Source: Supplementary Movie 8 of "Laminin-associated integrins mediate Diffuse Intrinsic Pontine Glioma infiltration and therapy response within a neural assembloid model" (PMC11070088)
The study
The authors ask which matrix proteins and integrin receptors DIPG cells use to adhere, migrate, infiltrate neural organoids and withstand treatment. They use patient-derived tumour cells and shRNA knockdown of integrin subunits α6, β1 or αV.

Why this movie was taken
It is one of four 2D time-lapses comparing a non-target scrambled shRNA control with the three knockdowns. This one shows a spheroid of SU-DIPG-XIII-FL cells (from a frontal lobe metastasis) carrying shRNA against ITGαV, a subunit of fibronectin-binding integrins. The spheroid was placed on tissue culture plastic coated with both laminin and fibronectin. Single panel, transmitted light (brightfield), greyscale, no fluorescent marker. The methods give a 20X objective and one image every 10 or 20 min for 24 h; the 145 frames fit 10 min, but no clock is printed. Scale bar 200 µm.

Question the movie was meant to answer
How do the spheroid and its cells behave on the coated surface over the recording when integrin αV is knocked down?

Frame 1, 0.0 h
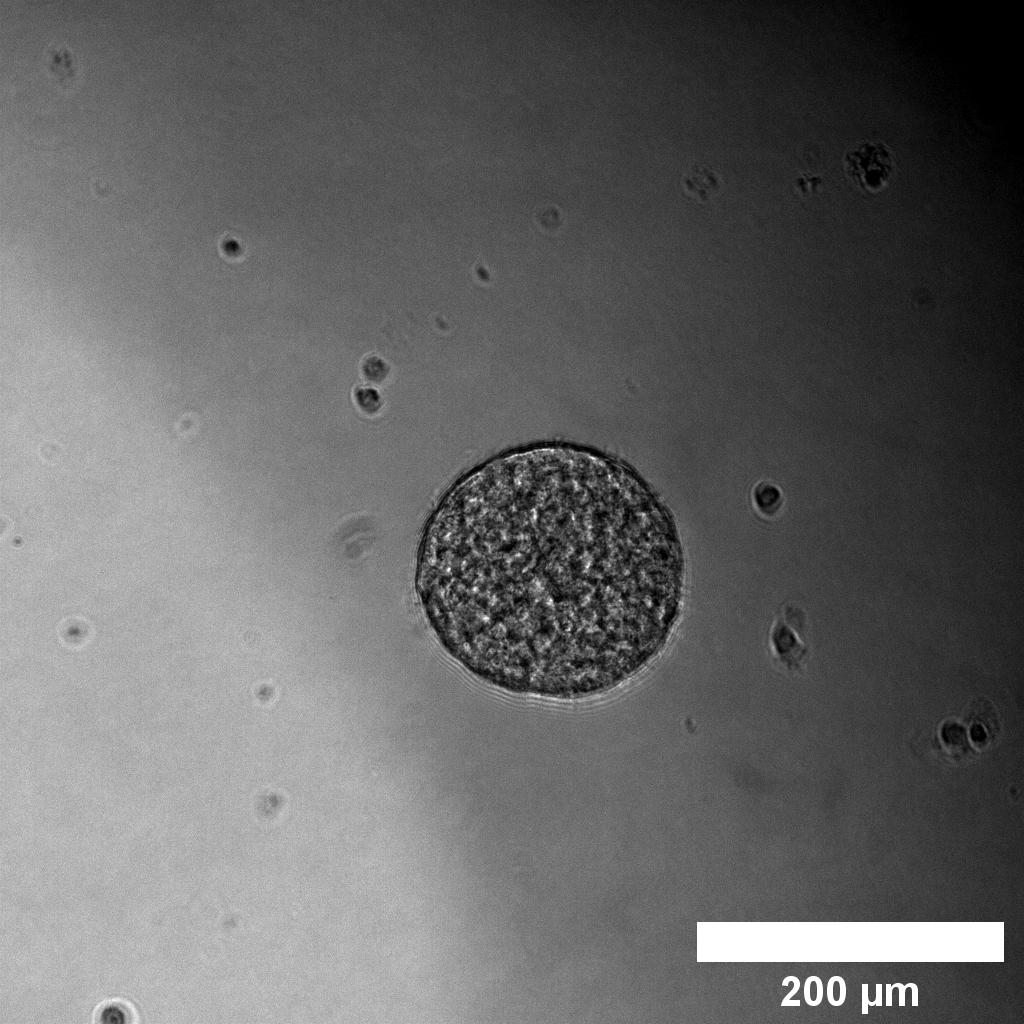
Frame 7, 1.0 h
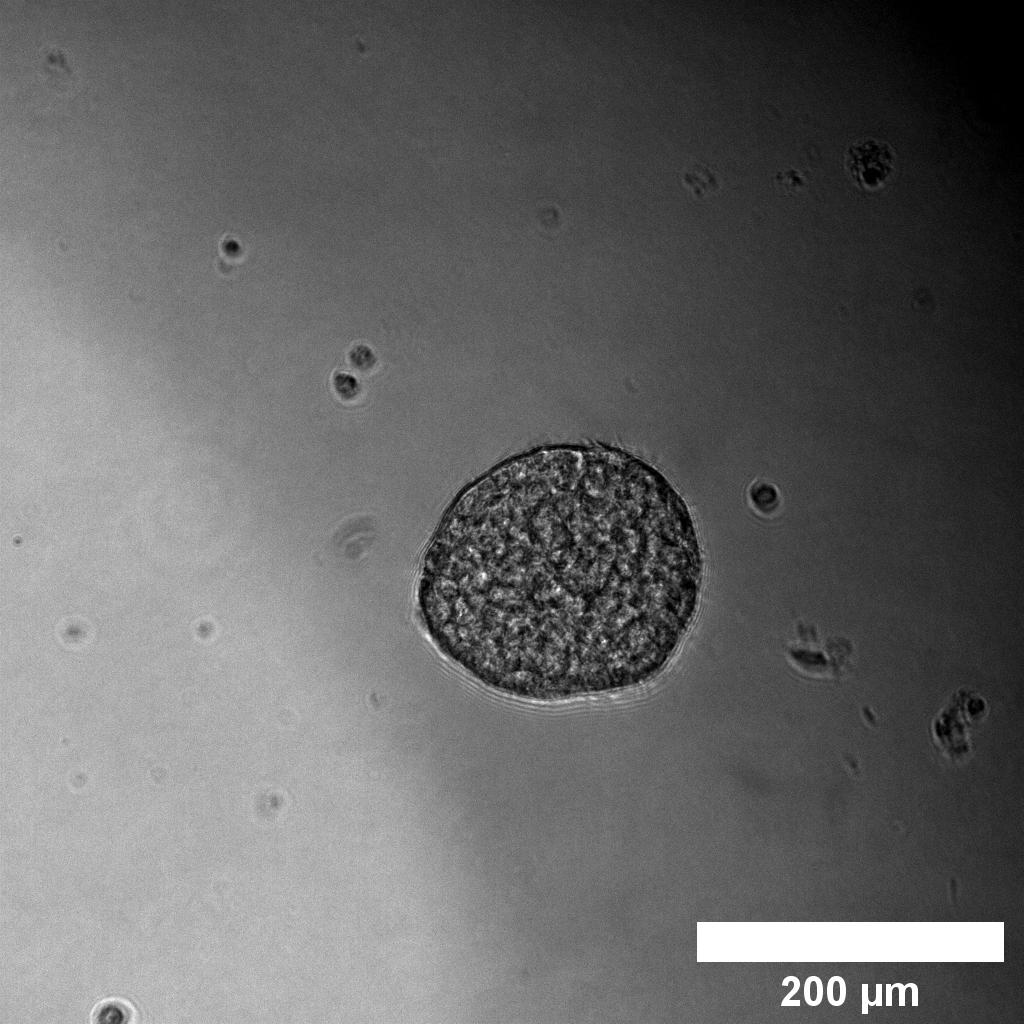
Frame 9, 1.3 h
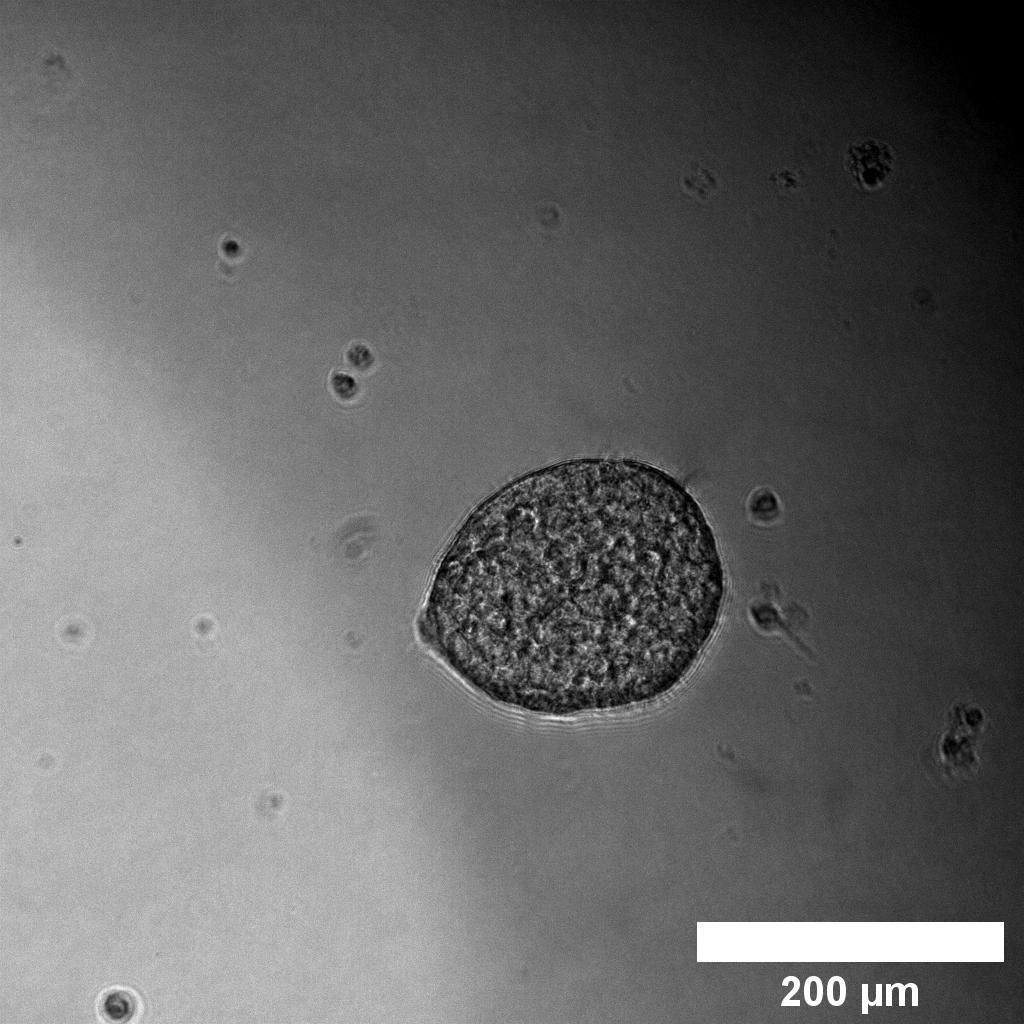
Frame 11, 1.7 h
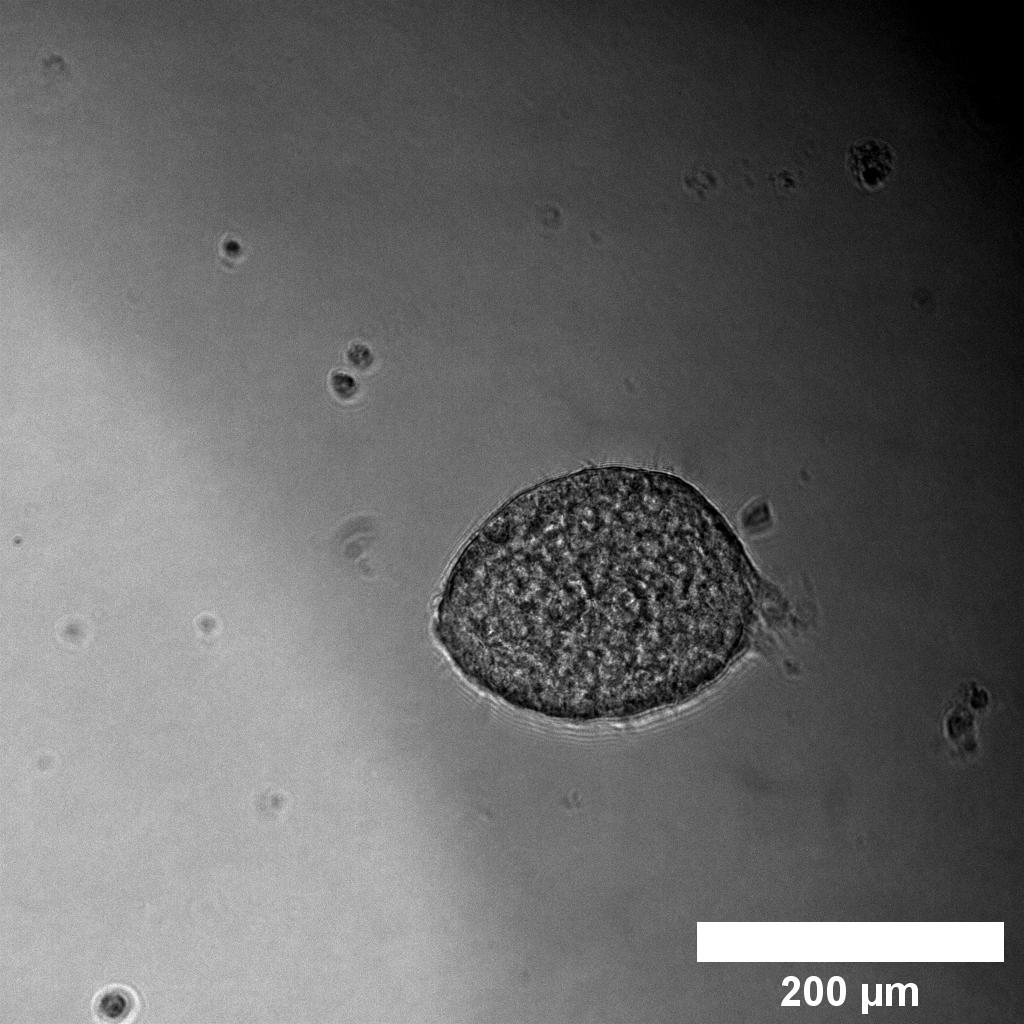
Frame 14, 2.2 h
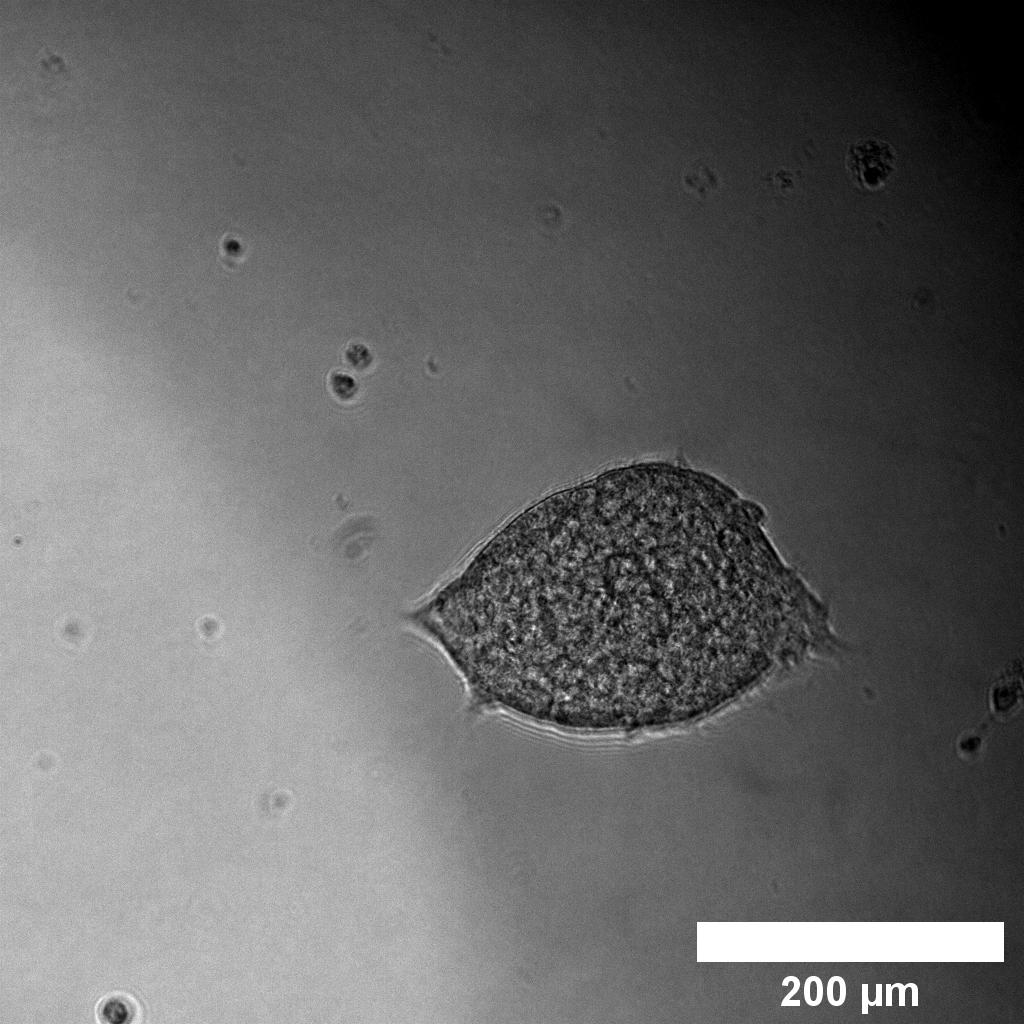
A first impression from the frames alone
The spheroid spreads and then dewets, suggesting failure to maintain adhesion rather than to start it. Frames: the compact mass is stretched between opposing grips by 2.2 h, reaches a large footprint with a neck by 5.3 to 6.7 h, forms a broad front at 8.7 h, and is a near-smooth ovoid by 10.8 to 11.3 h. It does not spread again to that extent. Established knowledge: cell aggregates can wet or dewet a surface depending on the balance of cohesion, contractility and substrate adhesion. Inference: αV-targeted cells may be able to start contacts through laminin receptors, α5β1 or residual αV, but may be unable to mature or renew them once contractility rises. This separates initiation from maintenance, a distinction that an endpoint image would miss. It is a single spheroid.

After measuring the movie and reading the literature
Tumour ball spreads, lets go, rounds up again
In one movie, one ball of childhood brain-tumour cells with reduced integrin αV first spread over a coated dish about as far as the one filmed control, then let go in two bursts and rounded up while still moving, whereas the control kept spreading.

What cannot be tested comes first. There is one αV-knockdown movie and one matching control. Nothing here measures contact area, adhesion lifetime or contractility, and there is no second shRNA or rescue. The cause and mechanism are therefore inference.

What is seen is clear. The spheroid's projected area rises to 1.89 times its start by 6.3 h, falls to 1.38 times at 11 h and 1.18 times at 17 h, and ends at 1.27. The fall comes in two bursts, with a partial re-spread between; drawn-out corners and a neck vanish and the edge turns smooth. Fixed marks do not move. The outline runs off the right edge for part of the time, but the key frames of both bursts are unclipped, and four thresholds and a protrusion-free outline give the same curve.

The scrambled control rises to about 1.75 times by 4 h, dips 5%, then reaches 3.5 times. It was already attached in its first frame, so the clocks are not exactly matched. The α6 spheroid stays flat and the β1 spheroid slowly shrinks; both began larger. So, in one spheroid per condition, αV knockdown shares the first phase of spreading and lacks the second.

Edge release of a cohesive mass is the best description. 'Failure to maintain adhesion' is too strong: the spheroid keeps filopodia, throws out a tether at 12-17 h and ends 144 µm from where it began. The paper already describes 'walking' on fibronectin, blaming surface adhesion too weak to beat cell-cell adhesion, and that may cover much of this. Fibroblasts lacking αV begin adhesion to fibronectin, and more strongly than with it, but only over two minutes; this fits easy starting and speaks against a simple weakness. Texture contrast ends above its starting value, which flattening and re-thickening alone do not explain.

The paper reports reduced 2D migration for all three knockdowns as a 24 h area ratio. Figs 1-4 do not show this experiment. Fig. S8 does, but its image would not open, so an intermediate time point there cannot be excluded.

The start-versus-hold distinction is known: talin1-depleted endothelial cells begin spreading like controls and cannot maintain it. Active dewetting of contractile cell masses is also known. What remains is a new case, in one αV-knockdown glioma spheroid. It is worth replicate time courses with both shRNAs, and is not yet evidence for an αV-specific maintenance role.

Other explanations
1. Stick-slip walking is the better description, about 40% (overlaps with the best explanation). For: the paper's 'walking' on fibronectin; net movement 144 µm and repeated re-gripping. Against: the one fibronectin movie showed no near-doubling of area.

2. Difference between individual spheroids or fields (coating, neighbours, one-sided pull), about 35%. For: one per condition; spreading is mainly to the right, where neighbouring cells are absorbed. Against: release occurs on several sides; the cells look too few to explain the area, though they were not measured.

3. Stress or death, about 8%. For: bubble-like blebs from about 13 h. Against: they follow the collapse, and movement continues to 24 h.

4. Clipping, drift or threshold artefact, under 3%. Against: checks.

5. Controls do the same: not seen in the 1 control (5% against 38%); other controls unknown.

6. Off-target shRNA or residual αV: not testable; which shRNA was filmed is not stated in the text read.

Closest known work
Nearest: PMC2958305 (opened). Talin1-knockdown endothelial cells adhere and begin to spread with similar kinetics to control, but do not maintain it, becoming arborized or elongated with reduced area. Same start-versus-hold logic with an integrin partner; differs in single cells, talin not αV, and shape.
PMC10008632 (opened): smooth-muscle layers on fibronectin detach when contraction beats adhesion, then round up by active dewetting. Same release and rounding; no integrin knockdown.
PMC11696905 (opened): EpCAM/Trop2 knockdown tunes spheroid wetting; no spread-then-collapse in passages read.
PMC12442610 (opened): RAB5A raises integrins α2, α5, β1 and drives spheroid wetting; opposite direction.
PMC5290147 (opened): αV not needed for early fibronectin adhesion; up to 120 s only.
PMC11070088 (source, opened): same movie, 24 h endpoint, walking.
Left as new: this sequence in one αV-knockdown glioma spheroid, with a control that shares only the first phase.

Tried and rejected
First segmentation caught the dark corner in some frames and was dropped; a full-resolution run returned nothing; the half-resolution version was checked by overlay, eroded to remove halo, then repeated without protrusions and at four thresholds. At the strictest threshold the control's thin cells are partly lost (x2.55 instead of x3.4-3.6 at 24 h), but it still spreads. The fibronectin mask includes protrusions, so its 18% fall is an upper bound on any change of the core; it is still an unfavourable measurement. The β1 spheroid's 12-13% shrink shows that slow compaction alone gives some fall. Clipping, drift and repeated frames were rejected.

